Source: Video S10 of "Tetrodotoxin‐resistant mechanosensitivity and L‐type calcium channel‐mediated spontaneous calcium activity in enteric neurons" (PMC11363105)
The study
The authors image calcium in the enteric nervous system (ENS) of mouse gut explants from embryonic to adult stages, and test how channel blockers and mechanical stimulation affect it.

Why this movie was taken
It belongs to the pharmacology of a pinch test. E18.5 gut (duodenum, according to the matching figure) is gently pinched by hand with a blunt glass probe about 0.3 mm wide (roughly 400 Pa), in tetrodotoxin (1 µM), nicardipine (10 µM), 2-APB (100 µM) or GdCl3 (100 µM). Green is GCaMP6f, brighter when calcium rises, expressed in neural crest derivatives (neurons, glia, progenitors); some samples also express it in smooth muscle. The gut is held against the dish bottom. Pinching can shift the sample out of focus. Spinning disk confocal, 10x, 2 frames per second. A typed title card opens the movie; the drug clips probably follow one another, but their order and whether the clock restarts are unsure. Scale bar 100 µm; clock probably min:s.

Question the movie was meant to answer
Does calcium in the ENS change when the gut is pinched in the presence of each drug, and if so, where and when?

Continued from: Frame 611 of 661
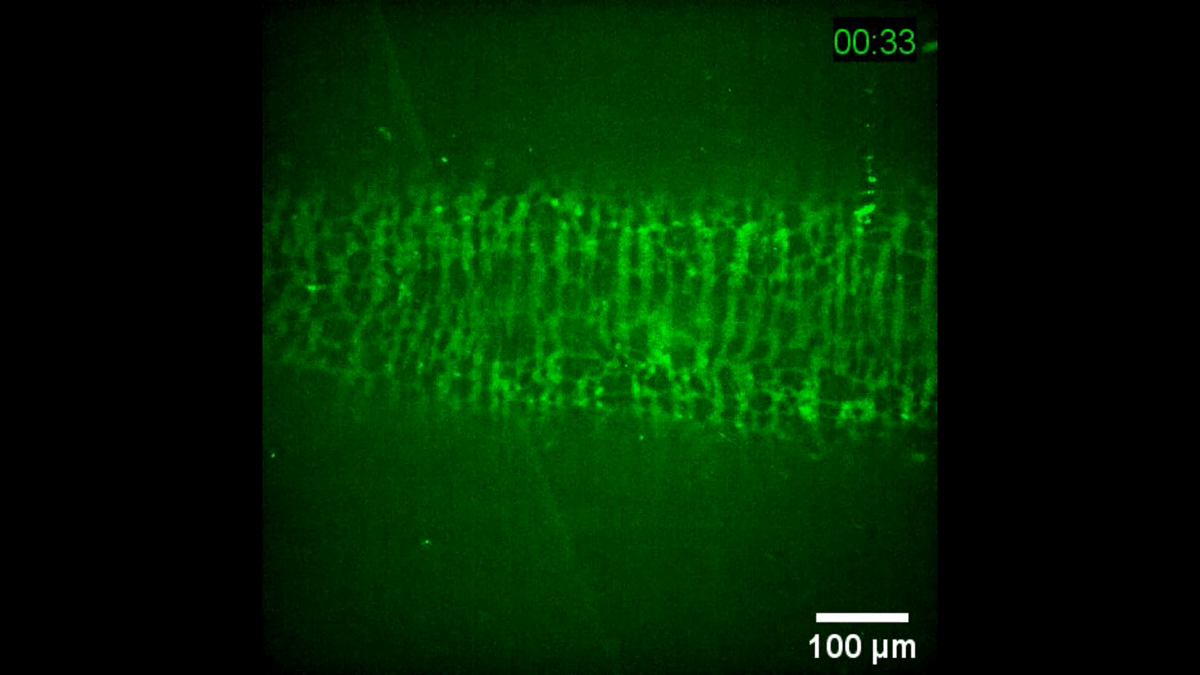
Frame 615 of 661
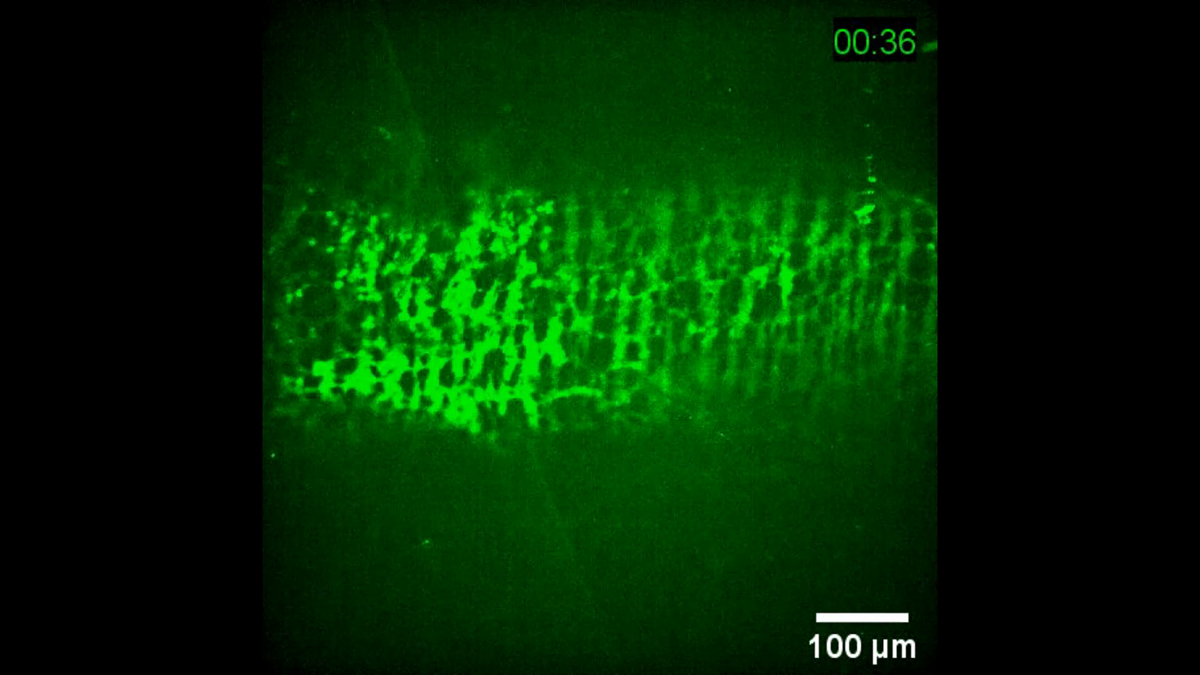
The enteric network still responds to the pinch in GdCl3, so gadolinium at this dose does not abolish mechanical activation. At 00:34 the gut flattens and shifts as if pressed, and a few strands beside the distorted wall already exceed rest. By 00:36 the wall has sprung back and crest cells across the visible width form a saturated mesh about one gut width long. Its open gaps again point to plexus rather than muscle. The rise from baseline takes about three seconds, too strong for refocusing alone.

Beyond a fairly abrupt edge, ladder-like strands and one separate cluster brighten less, while most of the remaining network stays near rest. Steep local strain could explain the edge; the outlying cells may be recruited by neighbours or feel uneven stretch. Store release, gadolinium-resistant channels, membrane injury or incomplete block could all supply the calcium, so Piezo is not excluded.

The quiet period before 00:34 now looks like a true pre-pinch baseline.

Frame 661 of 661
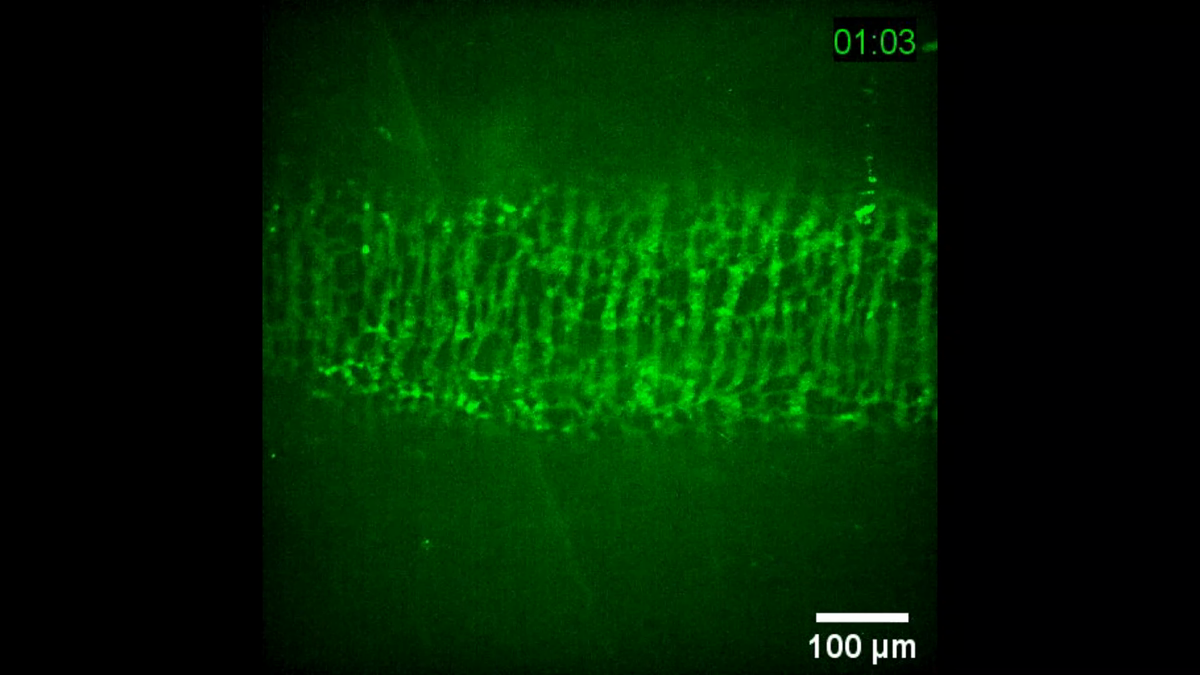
The crest-cell network clears its pinch-evoked calcium in GdCl3 within about 15 s, and the response stays local. The mesh remains saturated at 00:40, breaks up by 00:44 and is mostly gone by 00:49, with slower fading until 01:03. Its fairly abrupt edge never advances, so there is no sign of a spreading wave. The strands beyond it look clearer, especially along one border, but this gradual change fits the wall settling back into focus better than late recruitment.

Strands across the responding stretch close up along the gut from 00:36 to about 00:45, while those farther away mainly shift toward it. Local muscle contraction fits this, but the wall was strongly displaced and may partly be recovering its shape.

Small spots along both borders of the pinched stretch fade last, perhaps strained or injured cells, and no saturated core remains. An untreated gut in a companion movie also clears most of its response within about 20 s without a lasting core, so quick recovery here need not mean that gadolinium blocked a late phase.

The pinch raised calcium under all four drugs, so no single targeted route appears essential, within the limits of incomplete block. Without an untreated clip of these same guts at matched force, partial inhibition cannot be judged.

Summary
The duodenal enteric nervous system is a mesh of crest-derived ganglia and fibres whose cells raise cytosolic calcium when the wall is deformed, then clear it with pumps and stores. Four guts, one per drug, showed this in turn. In tetrodotoxin, crest cells rose between 00:13 and 00:15 over more than a millimetre, recruited further strands until about 00:21, and mostly cleared by 00:39; a probable pinch-site patch stayed saturated beyond 01:20. In nicardipine, the probe flattened the gut at 00:13; cells along one flank rose within about two seconds, then activity shrank to a small core by 01:04. In 2-APB, the gut was disturbed at 00:06, separate clusters joined into a saturated mesh by 00:09, and most had dropped by 00:18. In GdCl3, the gut deformed at 00:34; a local mesh saturated by 00:36 and largely cleared by 00:49. All four guts were still and quiet beforehand. Afterwards the wall shortened along its axis by about 5% in tetrodotoxin and nicardipine, and probably around the pinch in GdCl3, but not measurably in 2-APB.

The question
Yes: calcium rose in the ENS after the pinch, or probable pinch, in every drug. It began within seconds, in plexus strands near the disturbed wall. It extended furthest in tetrodotoxin (frames 131–209), followed one flank in nicardipine (335–411) and 2-APB (489–537), and stayed within a fairly abrupt edge in GdCl3 (615–661). The movie answers whether, where and when clearly for these four guts, but only partly shows what each drug does. It has no untreated clip, replicates, measured force or proof of block; the probe is not always visible, saturation hides peaks, and the 2-APB card reads 20 µM, not 100 µM. Neurons, glia and any contributing muscle cannot be separated.

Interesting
Crest cells joined late in tetrodotoxin: the far end lagged the middle by one to two seconds and one flank by about three. This could mean spread by ATP, glia or gap junctions without TTX-sensitive spikes. Confidence is high for late recruitment, low for mechanism. Test with apyrase, P2 blockers or gap-junction blockers, using neuron- and glia-specific GCaMP and a calibrated probe.

The gut shortened after the pinch even in tetrodotoxin or nicardipine, but not in 2-APB. An untreated gut in a companion movie shortened too. Muscle may contract without TTX-sensitive spikes or L-type channels, perhaps using stores; passive recoil or a milder pinch in 2-APB could also explain this. Confidence is high for the movement in the first two drugs, low for its cause. Test with muscle calcium and force recordings at matched indentation.

A core stayed bright for about a minute in tetrodotoxin and nicardipine, but not in 2-APB or GdCl3. Untreated guts in companion movies also cleared without such a core, so its absence need not be a drug effect; the first two pinches may have injured more cells. The companion movie of three consecutive pinches argues against wounding as the cause of the main rise, but not of this core. Confidence is low. Test with propidium iodide at matched force.

Separate clusters rose first in 2-APB, and the gap between them filled within about two seconds. Some cells may be more mechanosensitive, or strain may be uneven. Confidence is high for the sequence, low for the cause. Test with repeated calibrated indentation and strain mapping.

